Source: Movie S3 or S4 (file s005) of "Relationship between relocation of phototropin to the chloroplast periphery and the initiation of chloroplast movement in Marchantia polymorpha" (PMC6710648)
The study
The authors compare cells of gemmae just taken from the gemma cup (0-day-old) with cells of gemmalings cultured for 1 day, asking how chloroplast behaviour relates to where the blue-light receptor kinase phototropin is located.

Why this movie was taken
It is one of a set testing chloroplast responses to local blue light in the two ages. Living tissue, held in a hydrogel, is filmed in transmitted red light on a temperature-regulated inverted microscope; the image is greyscale with no fluorescent marker. The white circle marks the area irradiated by the blue microbeam. If Movie 3, it is a 0-day-old gemma at 5°C; if Movie 4, a 1-day-old gemmaling at 22°C; both use weak blue light (1 W/m2). Single panel, 90 frames; frame interval not given and no clock. The white bar is a scale bar, probably 10 µm as in the related figure.

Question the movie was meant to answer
Do chloroplasts change position relative to the irradiated circle over time, and if so, how?

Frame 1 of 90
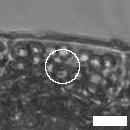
A cell at the margin of the Marchantia gemma or gemmaling carries chloroplasts in its cortical cytoplasm, where they can be repositioned to suit the light. Its outer wall borders the medium, and apparent side walls on either side suggest a cell about 30 µm wide if the bar is 10 µm. Marchantia has a single phototropin, a blue-light receptor kinase whose LOV domains sense the light. In other land plants, phototropin signalling reorganises short actin filaments at the chloroplast edge, moving the organelle along the plasma membrane. Weak light normally attracts chloroplasts, improving light capture; strong light repels them, limiting photodamage. Cold can turn the weak-light response into avoidance, because photoactivated phototropin persists longer. Chloroplasts entering the beam would therefore indicate accumulation, and chloroplasts leaving or stopping at its border would indicate avoidance.

At the start, chloroplasts show no clear bias toward or away from the beam. Roughly four or five bright bodies, probably chloroplasts, lie within the circle, and others flank it, including one just outside its edge. Some have bright centres and dark surrounds, probably from refraction and red absorption. Thin, elongated profiles deeper in the tissue may be chloroplasts seen edge-on. One frame cannot reveal movement, or whether irradiation has begun.

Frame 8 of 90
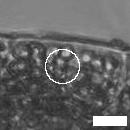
The chloroplasts show no coordinated response to the beam yet. The chloroplast just outside the circle stays outside, and its neighbours toward the side wall keep their order and spacing, with none moving steadily toward the light. Most of them shift by about half a micrometre in the same direction, some of it probably tissue drift, since chloroplasts on the far side of the beam shift similarly. Within the circle, one chloroplast beneath the outermost one moves slightly further, by roughly 1 µm toward the centre, too little to call accumulation.

The ring-like body deep in the circle breaks up into small spots, but a similar one outside also blurs, so tilting or a focus change is more likely than avoidance.

If the beam is already on, this quiet start would fit the lag expected while phototropin signalling biases the actin at the chloroplast edge. A weak or absent response would look the same, so neither accumulation nor avoidance is supported yet.

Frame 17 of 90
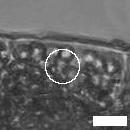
The chloroplasts still show neither coordinated accumulation nor avoidance, but one near the beam now approaches it while those on the other side edge away. On the flank toward the nearer side wall, a small body separates from beneath a flanking chloroplast by about frame 13 and lies against the circle by frame 17, roughly 1–1.5 µm closer to the light than at frame 8. The side wall there shifts only about 0.2 µm the same way, so most of this is movement within the cell, although a hidden neighbour coming into view would look similar.

On the flank toward the farther side wall, the chloroplast just outside the circle moves outward by about 0.7 µm and its neighbours by about 0.5–0.8 µm, with 0.3 µm of wall shift in the same direction. The one beside the beam also changes from a round to an irregular outline, probably by tilting against the plasma membrane. Inside the circle, the outermost chloroplast stays put, so nothing is clearing the irradiated area.

The shifts on the two flanks run the same way across the cell, toward the light on one side and away on the other. Small repositioning on cortical actin can do this; phototropin-directed movement should build into a trend pointing to or from the beam on both sides.

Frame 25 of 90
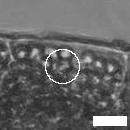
One chloroplast is now crossing into the beam, although the cell as a whole shows no consistent attraction or repulsion. The small body that had come up to the circle on the flank toward the nearer side wall moves about 1 µm further and straddles the border by frame 25. The side wall shifts only about 0.2 µm the same way, so drift does not carry it in.

Its neighbours do not follow: two chloroplasts nearer that wall shift about 0.5 µm away from the light, against the wall's own small shift. On the other flank, the outward trend pauses; the chloroplast just outside the beam moves back by about 0.2–0.3 µm and deeper by about as much, while its two neighbours stay nearly in place.

Inside the circle, the outermost chloroplast stays put and the central one changes outline. The nearer side wall sharpens meanwhile, so a focus change may contribute to outlines and brightness. One chloroplast entering while others beside it back away could be the start of weak accumulation or undirected travel along cortical actin; the interval does not separate them.

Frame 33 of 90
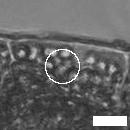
A chloroplast enters the beam from one flank while those on the other flank resume moving away, so the cell shows neither pure attraction nor pure repulsion. The body that straddled the border at frame 25 lies just inside by about frame 29 and about 1 µm inside the border by frame 33. A second, fainter body appears behind it from about frame 28, outside the circle on the same path.

On the flank toward the farther side wall, the chloroplast just outside the circle moves outward by about 0.7 µm and its neighbour by about 1 µm, while the third and the wall itself shift only about 0.2–0.4 µm. Some movement within the cell is therefore likely, undoing the earlier return. Nearest the other side wall, one chloroplast also moves a few tenths of a micrometre away from the light.

Inside the beam, the outermost chloroplast remains, while the central bodies change from patches to an oblique band, where tilting or focus could explain much. The arrival is followed across the border, so the beam is not repelling this chloroplast. With only one followed arrival and opposite movement on the other flank, travel on cortical actin remains as plausible as phototropin-directed accumulation.

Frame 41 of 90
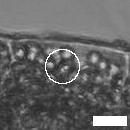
The cell now shows small outward chloroplast shifts on both flanks of the beam, but the irradiated area keeps its chloroplasts, including the one that recently entered. On the flank with the clear strip of cytoplasm beside the circle, the nearest chloroplast moves about 1 µm away from the light and slightly toward the outer wall, fastest between frames 33 and 37, then more slowly. Its outline rounds up at the same time, so tilting may account for part of the shift. Its neighbours move about 0.5–0.6 µm, and two chloroplasts near the opposite side wall move about 0.4 µm outward, although that wall shifts about 0.2 µm the other way.

Not everything retreats. The recently entered chloroplast stays inside, and the fainter body behind it creeps about 0.5 µm toward the border. The outermost chloroplast also remains, and the central band resolves into a compact bright body, probably by tilting or focus.

In other plants the avoidance signal stays within the irradiated area, while the accumulation signal spreads beyond it. Retreat in unlit cytoplasm is therefore not explained by local avoidance, and it runs against accumulation, although the bodies closest to the beam on one flank move as accumulation would predict. Stepwise, undirected repositioning on cortical actin remains possible.

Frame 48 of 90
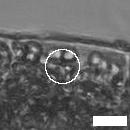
Chloroplasts close to the beam on the flank opposite the clear strip draw in, while those farther away or on the other flank hold or back off, so the cell still shows no single direction. One that had straddled the circle's outer border slides in by about 1.5 µm and becomes a compact body inside by frame 48, and its part outside the border disappears. Two overlapping bodies separating could mimic some of this. The small body trailing the earlier entrant moves about 1 µm and reaches the border. The side wall shifts only about 0.2 µm the same way. Near that wall, however, one chloroplast shifts about 0.4 µm away.

Beside the clear strip, the nearest chloroplast moves about 0.5 µm further out and 0.5 µm deeper, while its neighbours move about 0.3 µm or less.

Inside the beam, the outermost chloroplast shifts about 0.7 µm sideways. The earlier entrant changes from round to a streak between frames 43 and 45, as a disc-shaped chloroplast would on turning edge-on. Deeper tissue changes texture then too, so a focus shift may contribute. The irradiated cytoplasm keeps its chloroplasts and gains at its edge on one flank. This resembles weak accumulation there, but the absence of any approach from the other flank leaves phototropin steering unproven.

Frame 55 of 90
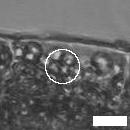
The chloroplasts beside the clear strip continue outward while those in the beam rearrange without clearing it. The nearest one, with its dark surround, moves about 1.2 µm further from the light and now overlaps its neighbour, which makes the end point uncertain. The third shifts about 0.5 µm, while the side wall stays nearly put. With earlier steps, the nearest has moved about 4–5 µm, of which the accumulated wall shift could explain about 1.3 µm. On the opposite flank there is little change now, but the chloroplast beside that side wall has come about 2 µm closer to it since the start. The bodies nearest the circle there have instead advanced, and one still sits on the border.

Inside the beam, the recent arrival at the outer border stays. The one that was outermost at the start shifts about 1 µm deeper and becomes mottled between frames 51 and 53. The compact central body moves about 0.7 µm toward the clear strip by frame 51, then fades; it might be heading out, but its path is lost. The current central spot is instead another streak beside it, probably turned face-on.

Walls and deeper tissue also change sharpness, so focus contributes. Chloroplasts far from the beam have separated from it and some close to it have entered, which neither simple avoidance nor simple accumulation predicts. Continued movement probably works on cortical actin, but phototropin steering is not shown.

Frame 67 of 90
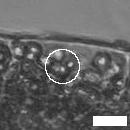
The cell's chloroplasts largely stop travelling, both outward beside the clear strip and inward from the opposite flank. The one with the dark surround moves no more than about 0.5 µm while its bright centre, shared with an overlapping neighbour at first, tightens to one compact spot, probably by overlap, tilting or focus. The third chloroplast and those near the opposite side wall barely move, and the small body on that flank stays on the circle's border.

Inside the beam, the chloroplast at the outer border stays. The mottled one, which was outermost at the start, gives way to a compact spot about 1 µm or more deeper, facing the clear strip. The central body stays within about 0.6 µm, and the chloroplast that entered earlier weakens to a faint patch beside it, so it can no longer be followed confidently. Two fainter bodies at the deeper border of the circle disappear between frames 65 and 67, leaving dark cytoplasm. They could have left, but neither can be followed outside, and the remaining bodies sharpen at the same moment, so a focus change explains this at least as well.

The irradiated cytoplasm therefore keeps its clearest chloroplasts and gains no more from its flanks. Repulsion by phototropin should have carried out those in the light first, so the earlier outward travel in unlit cytoplasm looks more like repositioning, probably on cortical actin.

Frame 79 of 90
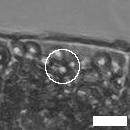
The cell still neither clears the beam nor gathers chloroplasts into it. A mottled body, perhaps a chloroplast, becomes distinct in the clear strip just outside the circle by frame 73 and stays there. It brightens in place, with no path traceable from inside, so arrival from another depth or a focus change is likelier than exit from the beam. The chloroplast with the dark surround moves only about 0.3 µm deeper, so its outward travel has not resumed.

Within the beam, the outermost chloroplast and the central body hold their places, while the one facing the strip shifts about 0.5 µm toward the border. Faint bodies reappear intermittently at the deeper border, weakening the idea that their earlier loss was an escape.

On the opposite flank, a chloroplast with two bright spots shows mainly one after frame 73, probably by tilting or by separating from an overlapping neighbour. These chloroplasts remain mobile, but phototropin-directed movement is still unproven.

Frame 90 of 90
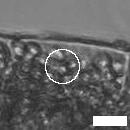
The cell ends the movie with chloroplasts still in its irradiated cytoplasm and no net gathering there. The outer-border, central and strip-facing chloroplasts all remain inside the beam, the last only about 0.3 µm nearer the border, while the mottled body just outside shifts about 0.5 µm toward it without entering. Beside the far side wall, the chloroplast with the dark surround and its neighbour move about 0.5 µm outward; on the opposite flank, two chloroplasts move about 0.2–0.4 µm toward the beam. These small shifts mostly share a direction across the cell, but both side walls stay within 0.1 µm, so whole-tissue drift does not explain them. The dark surround breaks up after frame 86 as deeper patches resolve into spots, suggesting tilt or refocusing, which could also move the bright centres.

Across the movie, chloroplasts travelled several micrometres away from the beam on the strip side, while on the other flank those close to it moved in and those by the side wall moved out. None can be followed out of the light. Such mixed movement, probably on cortical actin, shows no single phototropin-imposed direction. Weak attraction might be masked by undirected travel, or signalling might be weak or slow; without the frame interval or irradiation time, these cannot be separated, nor can the tissue age be inferred.

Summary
Phototropin senses blue light, and in other land plants it steers chloroplasts along the plasma membrane by reorganising actin. No clock is shown, so times are frame numbers and distances assume a 10 µm bar.

At frame 1, four or five probable chloroplasts lie in the beam and others flank it. On the flank facing the far side wall, the nearest chloroplast moves outward in steps until about frame 60. Before it overlaps a neighbour near frame 53 it has moved over 4 µm, about 3 µm relative to the wall; if its identity holds, it ends about 5.5 µm out, or 4.5 µm relative to the wall. On the opposite flank the cell behaves differently near and far from the light. A small chloroplast crosses into the beam over frames 17–33 and stays visible there until about frame 55. A second reaches the border by frame 51 and stops, and another straddling the outer border slides inside over frames 41–48. The chloroplast beside that side wall instead ends about 1.5 µm further from the beam and about 2.5 µm closer to the wall. Both side walls shift about 1.2 µm in one direction, too little to explain these movements. Inside the beam, the chloroplast that began outermost probably ends nearly 5 µm away, deeper and facing the clear strip; three or four remain at frame 90.

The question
The movie answers partly. Chloroplasts do change position relative to the beam, but not in one direction: away on one flank, and on the other, inward close to the circle and outward beside the wall. One chloroplast can be followed into the beam (frames 17–33), which argues against simple avoidance, as do those still inside at frame 90. In two other movies of this paper the circle empties completely over a similar number of frames, so clearing would have been visible. Accumulation is not established either, because arrivals come from one flank only and the number inside shows no lasting rise. Phototropin steering is therefore unproven. Focus changes, overlap and the lack of an unirradiated view of this cell limit the conclusion, and tissue age and temperature cannot be inferred.

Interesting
1. A chloroplast-poor zone widens under the outer wall, beside and partly above the beam (frames 41–67). Part of it opens as the body straddling the beam's outer border slides inside and the originally outermost chloroplast moves deeper. Whether the cell is withdrawing chloroplasts from this wall is unclear. Confidence is moderate that the zone widens, low about why. Confocal stacks of chlorophyll fluorescence, with and without the beam, would test it.

2. Neighbouring chloroplasts move in opposite directions, and the nearest one on the strip side moves in bursts separated by slower phases. This could reflect intermittent anchoring to cortical actin, or tilting that mimics travel. Confidence is moderate for the movements, low for the mechanism. Actin imaging, latrunculin treatment and a phototropin mutant would separate actin-based motility from blue-light steering.

3. A dark surround about 5 µm wide encloses a bright centre in one flanking body (frame 67) after two bright bodies came together there, and it breaks up by frame 90. The disc may be one chloroplast acting as a lens, or two overlapping, so the bright spot could move when an organelle merely tilts. Confidence is low to moderate. Chlorophyll fluorescence alongside a transmitted-light focal series would test this.

